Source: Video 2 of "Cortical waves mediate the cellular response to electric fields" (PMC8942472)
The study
The authors use Dictyostelium discoideum, including giant cells made by electrically fusing many single cells, to study signalling and actin activity at the cell cortex. They film cells on flat or nanoridged surfaces, with or without an applied electric field.

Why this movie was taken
It is part of the basic description of giant cells, here on a flat surface; no electric field is mentioned for this movie. A giant cell is much larger than a single cell, so cortical activity can be followed separately from movement of the whole cell. The confocal image is of the basal surface, the side touching the substrate. Green is PHCrac-GFP, which reports the membrane lipid PIP3 (signal transduction activity); red is limE-RFP, which reports filamentous actin. Single merged panel; overlap looks yellow to orange. Images every 10 s; the printed clock (read as min:s) runs from 00:00 to 09:50. Scale bar 10 µm. Smaller bodies beside the large cell are not identified by the caption.

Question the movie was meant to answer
How are the PIP3 and F-actin signals arranged on the basal surface of a giant cell, how does each change over time, and how do they relate to each other?

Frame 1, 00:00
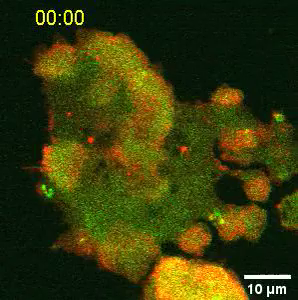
A giant Dictyostelium cell, made by fusing many single cells, is pressed against flat substrate, so its basal cortex can be watched as a sheet about 40-50 µm across. In these cells, Ras and PI3K act as an excitable system: once triggered, a membrane patch makes PIP3, promotes branched actin assembly, then turns refractory while neighbouring membrane fires. In other work this produces travelling cortical waves, often with F-actin strongest at the borders of PIP3-rich zones. PHcrac reports PIP3 and LimE reports F-actin; the movie asks whether the two rise, move and fall together.

The cortex is already patterned. A broad, curved band, several micrometres wide, carries both reporters above background along one side of the cell and into its interior, and separate active patches occupy other margins. LimE is grainy within and along these zones, suggesting actin assembles as many small clusters. Between them the membrane is quiescent, with PHcrac mostly at a dim, diffuse level that is probably cytosolic probe. A few compact LimE spots sit there without matching PHcrac, so some actin foci, possibly endocytic or adhesive, need no local PIP3 rise. Whether the band is a travelling wave, and in which direction, cannot be told from one frame.

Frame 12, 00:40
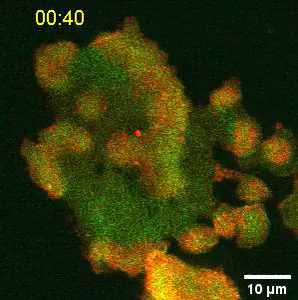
The main active band is a travelling wave: over 40 s its outer front advances about 3-4 µm, roughly 5 µm/min, while its inner edge vacates membrane behind it. PHcrac and LimE move together, so PIP3 production and actin assembly are coupled at this scale. In the lower part of the band, PHcrac looks relatively stronger toward the front and LimE toward the rear, hinting that F-actin builds or lingers after PIP3, though a merged image cannot prove a delay.

The patch on the opposite margin hollows out from a solid zone into an arch as it spreads. Its dim centre fits membrane turning refractory after firing, probably through delayed inhibition. The cell edge bulges outward where this arch and the main band reach it, whereas the quiescent margin between patches draws inward, consistent with wave-driven actin pushing protrusions.

The compact LimE spots turn over separately: the initial interior ones disappear and a new one appears within about 20 s, still without matching PHcrac.

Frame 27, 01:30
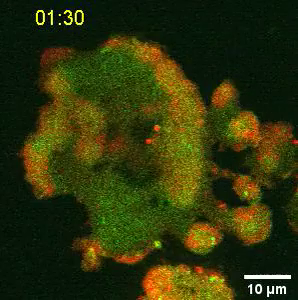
The main wave is still travelling outward, at about 4-6 µm/min, and the cell edge beside its upper half advances with it. Where the wave has run onto the upper margin, it narrows as its rear catches up, leaving a LimE-rich rim around membrane that has returned to a quiescent level. Refractory membrane behind it would explain why it does not turn back.

Fading patches now give better evidence of timing: the interior patch behind the wave and the upper corner lobe lose PHcrac while LimE persists, and the lower margin thins to a LimE-rich crescent as that edge withdraws. PIP3 is probably degraded before the actin network disassembles. The main band shows the same order more weakly: as its front passes, PHcrac and LimE rise together, within the 10 s between images, and then PHcrac sags while LimE holds its level. F-actin therefore seems to outlast PIP3 rather than to start late.

On the opposite side, the arch spreads inward and merges with a small neighbouring patch, while its outer segment remains at the margin. A pair of compact LimE spots sits in the wave's wake, again without matching PHcrac.

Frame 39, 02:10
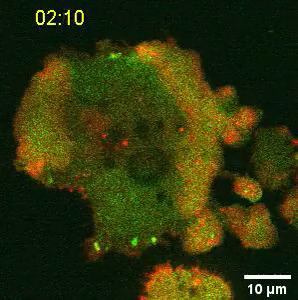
The main wave has now reached the margin: its front crosses the last few micrometres at about 5 µm/min, the dim strip ahead of its lower half disappears, and the band lies along the edge, which bulges outward as it arrives. The rear advances too, widening the quiescent wake, and PHcrac and LimE still share the band. At its lower end, the band meets a small rounded body carrying both reporters.

On the opposite side, the separate patches join by about 01:50 into one broad band. The notch between them fills and the margin there advances about 5 µm, so merged firing probably drives one broad protrusion. The inward spread noted earlier did not last: that arm loses PHcrac first, leaving a LimE remnant, again suggesting that PIP3 falls before F-actin disassembles.

Two active fronts now stretch the cell apart, while the lower margin loses its LimE crescent and draws in slightly. Compact PHcrac puncta there and at the upper edge lack comparable LimE; they may be folded membrane rather than waves. In the interior, new LimE spots replace the earlier pair. The vacated cortex also shows round areas dim in both reporters, the largest about 9-10 µm across, probably large vacuoles lying close to the base.

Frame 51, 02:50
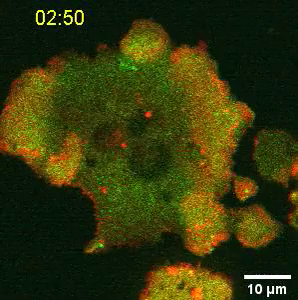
The waves outlast their arrival at the edge by pushing it outward: over 40 s both opposed margins advance roughly 3-4 µm, their bands keeping pace as the rears clear. Protrusion probably keeps supplying fresh basal cortex ahead of each wave.

The main band also gains and loses pieces. At its lower end, the small rounded body loses its visible boundary with the giant cell between about 02:10 and 02:30 and becomes a lobe of the active band, by fusion or through an existing out-of-plane connection. At its upper end, a piece detaches and, from about 02:20, drives a rounded protrusion about 10 µm wide, positive for PHcrac and LimE. On the opposite side, the lower inner end separates into its own patch, with LimE strongest along the side facing the parent band. Patchy refractory membrane could break a front this way. At that band's upper corner, PHcrac fades while a LimE-rich remnant persists, again fitting PIP3 loss before actin disassembly.

The quiescent lower margin stays narrow between the active sides; its corner tapers into a tail retaining PHcrac puncta, while most other puncta there vanish. Interior LimE spots keep turning over independently.

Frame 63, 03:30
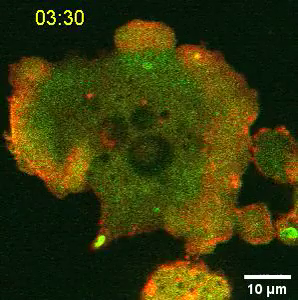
The two opposed sides now behave differently. The main wave keeps driving protrusion: its margin advances about 3-4 µm, and the rear of the band follows, keeping PHcrac and LimE together. Its lower lobe, where the small body joined, spreads inward along the base and blends with the band, filling the notch in the lower margin, so membrane added at the edge carries the same activity as the rest of the cortex. Another small body beside this edge shrinks as the margin reaches it, leaving a LimE-rich focus at the contact; fusion, uptake or lifting out of focus are all possible.

On the opposite side, the band clears from inside, leaving a LimE-rich rim, and after 03:10 that edge pulls back about 2 µm. Losing PIP3-driven actin growth probably lets cortical tension win there. Its lower patch reconnects along the margin, which still bulges.

The upper protrusion widens to about 13 µm but barely lengthens, shifting toward LimE. Behind it, PHcrac rises slightly without matching LimE. PHcrac also concentrates in the lower tail, where it may be folded membrane.

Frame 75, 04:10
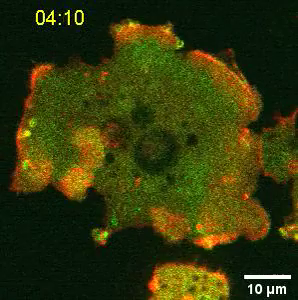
The cortical waves are ending at some edges while restarting inward. On the opposite side, the marginal band loses PHcrac and thins to a LimE-rich rim, and the edge withdraws about 2-4 µm, most at the upper corner. PIP3 again falls before F-actin, and the remaining actin rim no longer pushes. The reconnected lower patch splits again by 04:00. Its inner arm travels about 3 µm into quiescent membrane, PHcrac-rich at the tip and LimE-rich behind. Here PHcrac may also rise first, by several seconds, although that is shorter than the interval between images. That interior had probably recovered excitability.

The main wave's upper half and the upper protrusion also shrink to LimE-rich rims as their rears catch up, with little further advance. The lower band breaks, sending a patch sideways along the margin. Nearby, a small rounded body loses its visible boundary and becomes continuous with the giant cell, by fusion or through an existing out-of-plane connection.

Small PHcrac- and LimE-positive rings on the withdrawing edge may be macropinocytic cups or folded membrane.

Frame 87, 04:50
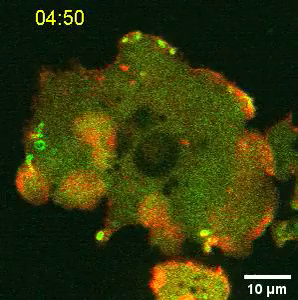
The giant cell has shifted from broad marginal waves to several smaller active patches. Along the upper protrusion and the side opposite the main wave, LimE rims now fade too, completing the sequence of PIP3 loss before actin loss, and both edges withdraw about 2-3 µm. The split inner patch travels about 3 µm deeper, roughly 5 µm/min, with PHcrac spread at its leading side and LimE behind, fitting F-actin that outlasts PIP3. Patches at the lower margin spread inward while also pushing the edge out 2-3 µm; one rounds into a lobe about 10 µm wide. The main-wave margin re-fires beside the neighbouring body, where a fresh patch advances about 3 µm, so this membrane has probably recovered excitability.

On the withdrawing edge, puncta carrying both reporters give way to PHcrac-rich rings, the largest about 2-2.5 µm across and just inside the margin. Here PIP3 outlasts actin, the reverse of the waves. Newly closed macropinosomes shedding their actin would fit, though folded membrane remains possible.

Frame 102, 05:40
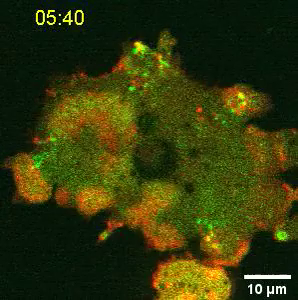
The travelling inner patch has become a broad arching wave, reclaiming membrane that recently fired. Over 50 s it grows from a patch about 9 µm wide to an arch about 19 µm across. Its outer front advances roughly 4-5 µm (about 5-6 µm/min), back toward the margin that withdrew after 03:30, so that cortex has probably recovered excitability within about two minutes. PHcrac dominates the outer zone and LimE the inner rim, around a quiescent core. At any one place, however, the two rise together as the front passes, within the 10 s between images; PHcrac then declines first while LimE stays near its peak. The layered pattern therefore comes mainly from F-actin outlasting PIP3, not from late actin assembly. Refractory membrane probably keeps the wave moving outward.

The rounded lower-margin patch shrinks and splits, while its neighbour spreads about 3 µm inward. The withdrawing upper protrusion crumples as PHcrac puncta multiply and a thin projection emerges. Near the main-wave side, a LimE-rich rim gives rise to a lobe.

The large PHcrac ring collapses into an irregular cluster by 05:20. With similar clusters on the withdrawing upper edge, folded membrane now looks at least as likely as macropinosomes.

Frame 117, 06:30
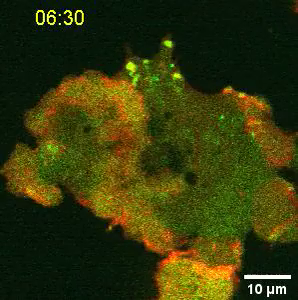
The inner arch has reclaimed the margin that withdrew after 03:30. Its outer front covers the last 2-3 µm, roughly 4-6 µm/min, reaches the edge by about 06:00-06:10, and then pushes it out about 2 µm into a smooth lobe. That cortex has therefore regained both excitability and the ability to protrude. The inward-facing front also moves about 2-3 µm over the interval, so the arch is widening on both sides.

From about 06:10, the arch's lower arm merges with the lower-margin patches into one continuous band, filling the notches between their lobes. As the quiescent core enlarges, the band shifts toward LimE overall. LimE stays strong at the inner rim, fitting actin that outlasts PIP3, but it now also lines the new outer margin, perhaps through extra assembly at the pushing edge. The lower margin also meets a bright neighbouring cell, and their contact becomes strongly LimE-rich without a matching PHcrac rise; which cell assembles that actin cannot be told.

The inactive upper protrusion withdraws while its puncta condense into bright clusters carrying both reporters. This favours folded membrane over PIP3 waves. Opposite the arch, the small upper lobe flattens into a LimE-rich rim.

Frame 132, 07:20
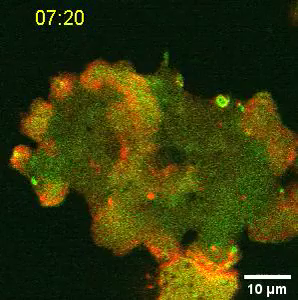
The outer part of the arch breaks up while its inward front keeps travelling. From about 06:50 the band at the margin separates into three rounded lobes about 4-7 µm wide, and the cortex behind them turns quiescent. Each lobe keeps both reporters and is LimE-rich at its edges, so patchy refractory membrane has probably confined firing to small, separate protrusions.

The inward front advances about 3 µm (roughly 3-4 µm/min), much as it did before, with LimE strongest at the band's rear. PHcrac and LimE rise together at the front, so the LimE-rich rear again fits actin persistence rather than delayed assembly. The wave sweeps across the base of the withdrawing upper protrusion, where most bright clusters disappear.

Part of the lower band pushes out about 5 µm as a rounded lobe, while its neighbour thins to a LimE-rich strip against the bright neighbouring cell. The main-wave side's upper rim re-expands into a PHcrac-positive lobe. On the withdrawing edge nearby, puncta give way to a PHcrac-rich ring about 3 µm across, a macropinocytic cup or folded membrane.

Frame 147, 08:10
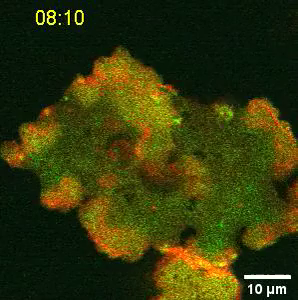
The arch-shaped wave is splitting into separate pieces. Its upper part crosses about 3-4 µm more of quiescent cortex and takes over the root of the withdrawing upper protrusion. The thin projection is lost, and the nearby margin advances about 3 µm as a broad dome, so this cortex has regained the ability to protrude.

The bridge to the lower margin goes quiet, leaving islands that lose PHcrac first but keep LimE for another 20-30 s, the clearest examples yet of actin outlasting PIP3. One island fades to a faint LimE ring about 5 µm across around a round area low in PHcrac; this is more likely the outline of a vacuole close to the base than a new ring wave. A separated inner patch still moves inward, PHcrac-positive ahead and LimE-rich behind. The activity has crossed the site of the large, dim round body seen since about 02:00, which reappears as the patch fades there. Refractory membrane probably isolates these pieces.

The lower lobe clears from inside into a marginal crescent that still pushes outward, whereas one of the three small lobes shrinks to a LimE-rich remnant and its edge withdraws.

The bright PHcrac ring collapses by 07:40; a dimmer ring appears slightly farther inside by 08:00. Repeated cup formation or refolded membrane could explain this.

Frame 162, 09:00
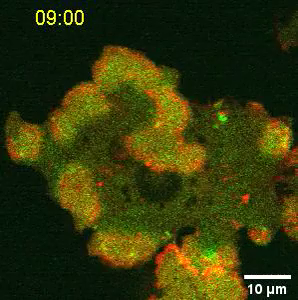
The wave fragments are reconnecting as their interiors go quiet. By 08:40 the upper dome clears from inside, leaving a curved band that pushes the adjacent edge out about 2-4 µm. The inner patch loses its leading part, then rejoins the band through a narrow bridge that broadens. The joined end also spreads about 2-3 µm into membrane that fired roughly a minute earlier, so excitability probably recovers there. LimE now edges both sides of this band. In other giant cells, LimE likewise forms two peaks enclosing a single PHcrac band [PMC6413885], so this fits actin at PIP3 borders better than a simple trailing lag.

On the opposite edge, neighbouring lobes merge into a curved band and the outermost one re-fires beyond a quiescent neck. Below, the marginal crescent splits: its upper part joins a neighbouring lobe, while its lower part remains a protrusion. The main-wave side shrinks to one compact patch plus LimE-rich remnants.

Beside the joined band, the round body about 9-10 µm across seen in earlier wakes is again dim in both reporters. It is probably a large vacuole excluding the probes near the base. The wave had run over its site, so it did not block activity there.

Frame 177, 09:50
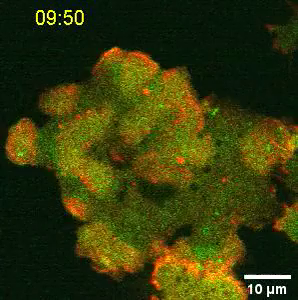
The waves have turned inward and are reclaiming the quiescent core. By 09:30 a PHcrac-rich arm leaves the joined band and crosses it, while the facing curved band moves in about 4-6 µm and clears from the margin. Its margin end is left behind as a dim, LimE-rich lobe that itself pushes outward about 4 µm. Much of this cortex had gone quiet only about a minute earlier, so its refractory period is probably short, allowing firing to return from the edge.

The lobe below splits the same way. Its inner part travels inward, PHcrac ahead and LimE behind, leaving a LimE-rich remnant at the margin. LimE-rich rears and the LimE borders noted at 09:00 therefore coexist.

Protrusion continues in places: the outer side of the joined band advances about 2-3 µm with a LimE-rich rim. The compact patch on the main-wave side spreads inward to nearly twice its width. Overall, PIP3 and F-actin start together and travel as shared waves, but F-actin extends to their borders and often outlasts PIP3, while compact actin foci turn over separately.

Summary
The basal cortex behaves as an excitable sheet: patches gain PIP3 and F-actin together, spread at roughly 3-6 µm/min, and leave quiescent membrane behind, probably because inhibition lags activation. At 00:00 one broad band crosses the giant cell. By 02:10 it has reached one margin while merged patches occupy the opposite one, and both edges bulge outward. Small neighbouring bodies become continuous with the main-wave side between 02:10 and 04:10. Between 03:30 and 04:50 many marginal bands thin to LimE-rich rims; several edges withdraw, while smaller patches start elsewhere. One inner patch grows into an arch from 04:50 to 05:40, reclaims a withdrawn margin by about 06:10 and pushes it out again. From 06:50 the arch breaks into lobes and fragments; some rejoin by 09:00, and by 09:50 waves are re-entering the core. Protrusion therefore tends to follow waves reaching the edge, and withdrawal their loss, although membrane tension and contact with neighbouring cells, including a LimE-rich contact from about 06:10, may also contribute.

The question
Largely answered for this cell. PHcrac and LimE share broad bands and patches that travel, split, merge and fade together (00:00, 02:10, 07:20), so the two activities are linked in space and time. As a front passes, both usually rise within one 10 s image interval. They part afterwards: in the main band and the arch, 60-80 s behind the front, PHcrac has dropped to about 55-70% of its peak rise while LimE is still at about 90% or more. This makes the front look PHcrac-rich and the rear LimE-rich, and leaves LimE rims or remnants as patches fade (04:10-04:50, 07:50-08:10). The difference is small in some later fronts (06:50-08:20). LimE is also grainier and can line both sides of a band (09:00), as reported in other giant cells [PMC6413885]. Images every 10 s cannot resolve delays of a few seconds, and correlation does not show that PIP3 causes actin assembly.

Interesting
Compact LimE foci appear and vanish within tens of seconds in quiescent cortex, without matching PHcrac (00:00, 02:10). They could be clathrin-associated endocytic sites or adhesions. I am confident they turn over separately, but not of their identity; co-imaging clathrin or paxillin, and inhibiting PI3K, would test this.

PHcrac-rich rings and clusters form mainly at withdrawing edges (04:50, 07:20), with little LimE in some. They could be macropinosomes that have shed actin, or folded membrane. I am unsure; fluid-phase dextran, a general membrane marker and z-stacks would separate these.

Waves return to cortex that was quiet for only about one to two minutes in places (05:40-06:10, 09:30-09:50), and broken fronts can rejoin. Quiet intervals between firings vary widely, typically two to three minutes and about a minute or less at roughly a quarter of re-firing sites. This suggests a short refractory period that varies across the cell. Re-firing is clear, but the cause of the variation is uncertain, since uneven substrate contact could also shape it. Kymographs, locally triggered Ras activation at set intervals and a contact-sensitive imaging method would test both.

